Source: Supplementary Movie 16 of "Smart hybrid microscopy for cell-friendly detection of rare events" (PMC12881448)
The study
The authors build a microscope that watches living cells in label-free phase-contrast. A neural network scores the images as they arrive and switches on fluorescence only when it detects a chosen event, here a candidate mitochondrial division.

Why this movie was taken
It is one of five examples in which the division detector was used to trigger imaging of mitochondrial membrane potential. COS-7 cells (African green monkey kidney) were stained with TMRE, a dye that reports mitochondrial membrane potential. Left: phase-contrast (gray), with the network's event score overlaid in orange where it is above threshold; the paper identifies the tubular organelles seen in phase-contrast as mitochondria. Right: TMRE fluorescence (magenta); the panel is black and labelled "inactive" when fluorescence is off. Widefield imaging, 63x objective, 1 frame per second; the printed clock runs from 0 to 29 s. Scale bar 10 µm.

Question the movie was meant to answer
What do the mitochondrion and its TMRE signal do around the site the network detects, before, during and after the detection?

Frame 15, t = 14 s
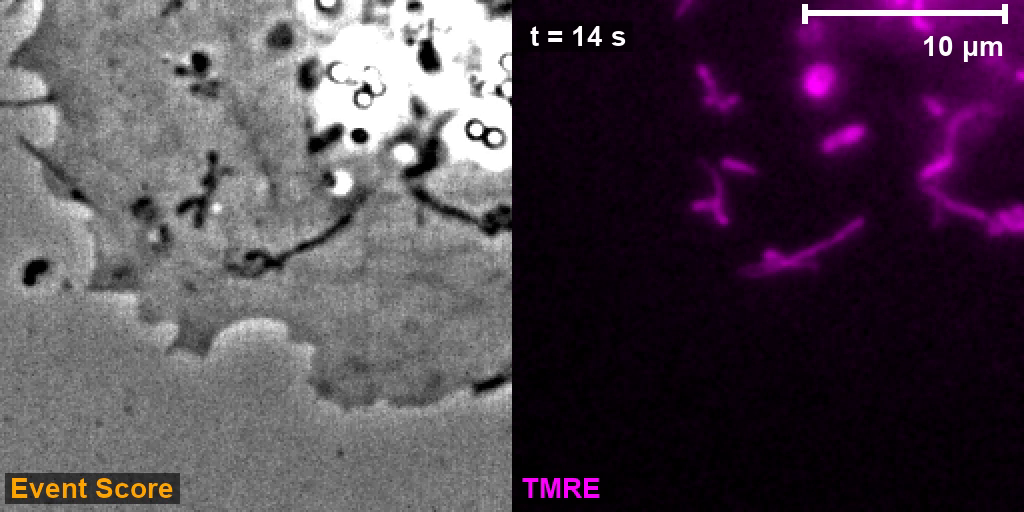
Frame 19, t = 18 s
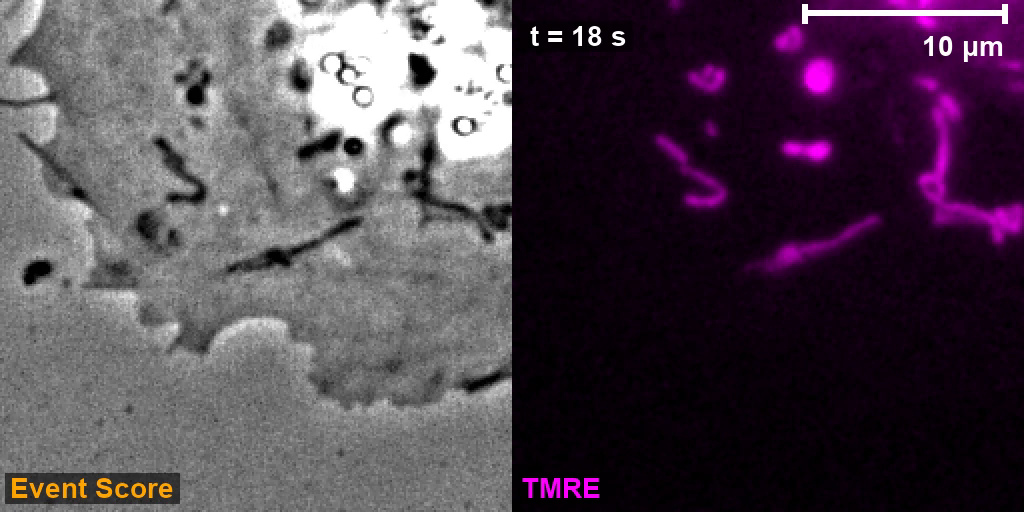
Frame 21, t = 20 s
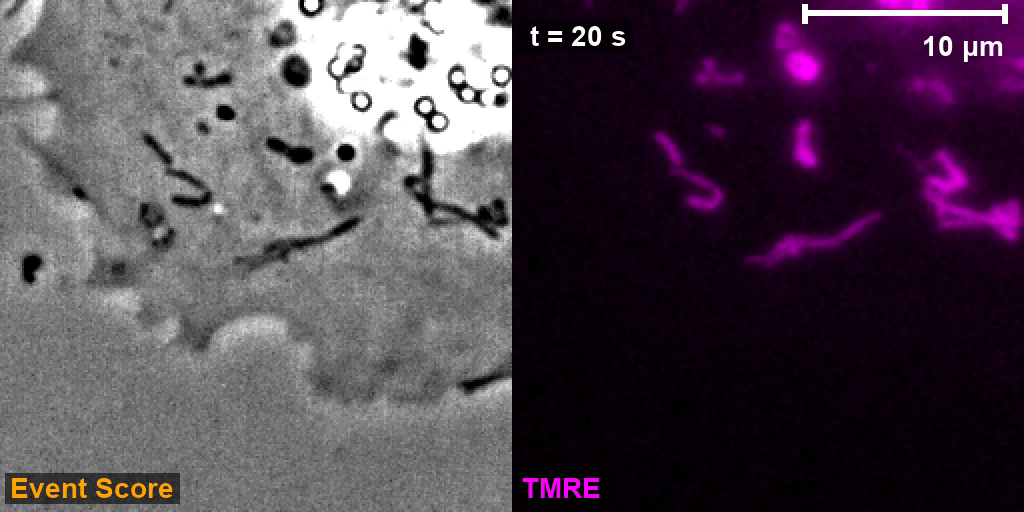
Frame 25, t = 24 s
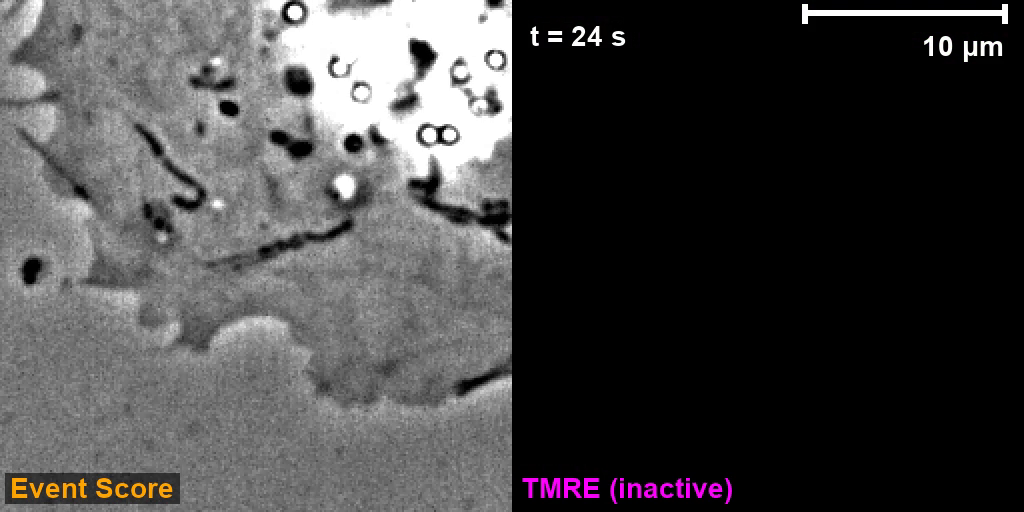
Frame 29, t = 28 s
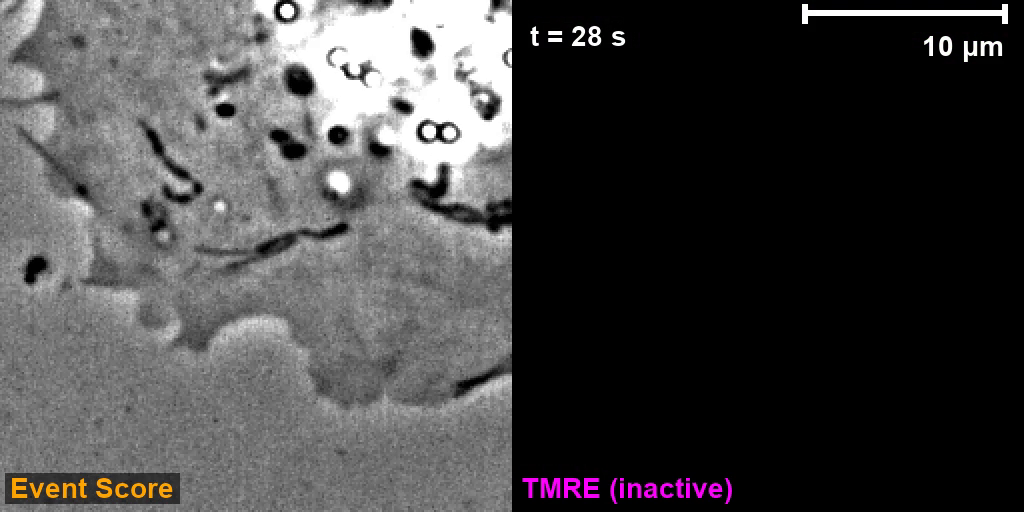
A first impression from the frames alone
The inner daughter behaves as a doubled, possibly braided pair of thin tubules, perhaps because its cut end folded back on itself. Seen: after the break the cut end hooks back and closes a small loop at 13-14 s, fine threads gather along it by 20-23 s, and at 23-29 s pale lens-shaped gaps and finally two prongs open in a stretch that had looked like one beaded tubule. Notes 9-10 saw two adjacent strands but not where the doubling might come from. Inference: the freed end and side tubules may have laid back and zipped along the trunk. A pair of twisted strands would look like beading, and could be mistaken for constrictions by eye or by a network. True longitudinal splitting, or a fenestrated flat mitochondrion, would be more unusual alternatives.

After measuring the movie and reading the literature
After division, one mitochondrion gathers older side threads
In one filmed mitochondrion, after it divides, one half reels its cut end into a thick knot and gathers up thin side threads like those already present before the break, so part of it looks double for a moment, but the images do not show a true doubled or braided pair.

The test most favourable to a doubled tubule came out against it. Pale gaps with a dark line on each side occur in 5 of 12 frames of the stretch called doubled, but also in 4 of 16 frames of ordinary trunk and 2 of 5 frames of the outer daughter. They are absent at 21-27 s, most of the interval claimed. Resolving the strands directly would need super-resolution, which this movie cannot supply; TMRE would merge strands this close and is off when the prongs are clearest.

What is there is simpler, and it is one event. The mitochondrion is branched. A thin branch is present in the first frame, and by 5-7 s at least one thin thread at the junction carries TMRE, with roughly 0.4 of the trunk's dye per length. The break opens between 10 and 11 s. The stub on the inner daughter hooks at 14 s, closing a small loop with a thread for one frame, and by 15-17 s is a knob on the junction. Threads then bundle with the trunk and two prongs splay at 25-29 s. That the prongs are the older threads is inferred, because the bundle between is unresolved.

The reader asked whether dye per length rises where strands overlap. It does, from about 1,100 to about 1,500 or more near the inner tip by 22-23 s, while the daughter's total falls about 6%. Trunk plus one thread would give this. So would compaction as the knot spreads, and the rise reaches trunk that the short stub never covered. A nearby round body brightens about 18% as well, so focus or illumination may contribute. The second trunk window has no steady trend (p = 0.11), only a jump in the last two frames. The test shows packing at best, not overlap.

In Movie 15 a V-shaped daughter closes into a rod after division, a loose parallel in 1 of 5 movies; the exact appearance was seen in none. Wide single mitochondria there and in Movie 12 also have pale centres in phase-contrast, which is a simple alternative.

Supplementary Fig. 9d shows this event but stops at clock 13 s, before the hook; the text mentions only recoil. Thin tubules that extend and retract in COS-7 cells are already described. What remains new is one example of such threads lying along a trunk after it divides. Their cause, and whether the look could fool the detector, were not tested.

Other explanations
1. Freed end folds back and zips along the trunk (the reader's version): about 10%. The hook is real, but the stub becomes a knot within 2-3 s and is never seen running along the trunk; it is too short to double about 4 µm.
2. Compaction, or a thick flattened single tubule with a pale centre: about 20% alone, and probably part of the answer. Wide mitochondria in Movies 12 and 15 show dark rims and pale centres, with TMRE filling the body in Movie 15. Fits constant total dye and the rise along the whole trunk; explains the prongs poorly.
3. Stable twisted or braided pair: about 3%. No crossing can be followed, no dips at frames 22-28, and gap frequency is not above controls.
4. True longitudinal splitting or fenestrated sheet: about 2%. Thin branches already existed before the break.
Needed but impossible here: super-resolution of outer membrane and matrix; TMRE at 24-29 s, when fluorescence is off; simultaneous phase and TMRE (a check shows visible motion between them). Two strands 0.36-0.45 µm apart with 0.5 µm blur give at most a 1% TMRE dip.

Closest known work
Nearest: PMC10998583 (opened by keyword). In COS-7 cells thin tubules protrude from mitochondria and then break off or retract into the body. Same: thin side tubules and their retrieval. Left as new here: only that, in one event, such threads lay along the trunk after it divided. PMC7478960 (opened by keyword): thin tubules of 80-350 nm extend and retract from tip or side of mitochondria in COS-7, KIF5B-driven; same kind of thread, different question. PMC12881448 (source, opened): recoil within seconds of division. PMC3486901 (search opening only): tip-to-side fusion and fission as dominant motifs. PMC6513570 (search opening only): free-ended nanotunnels in muscle. Searches for looping, zippering or longitudinal splitting gave nothing closer.

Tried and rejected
Pale gaps as proof of two strands: position counts looked enriched (10/184 against 3/458), but the frame-level test failed (5/12 against 4/16, p = 0.43). Geodesic straightening of the phase image depended too much on path choice to count strands. Two-peak TMRE search found none; simulation shows it could not have, so that null does not count. Totals for frames 12, 18 and 21 in a check merged neighbours and were replaced by a check. The a check dye-per-length window moved with the path ends, so it was repeated at fixed distance from the tip. Global gain change: not cleanly excluded. The round body rises about 18% and the region of the right-hand mitochondrion rises about 24% with movement, while the outer-daughter region falls 16% and the inner daughter's total is nearly flat. Movie 15 dye per length was noisy, with display background clipped to zero; only its shape change is used.

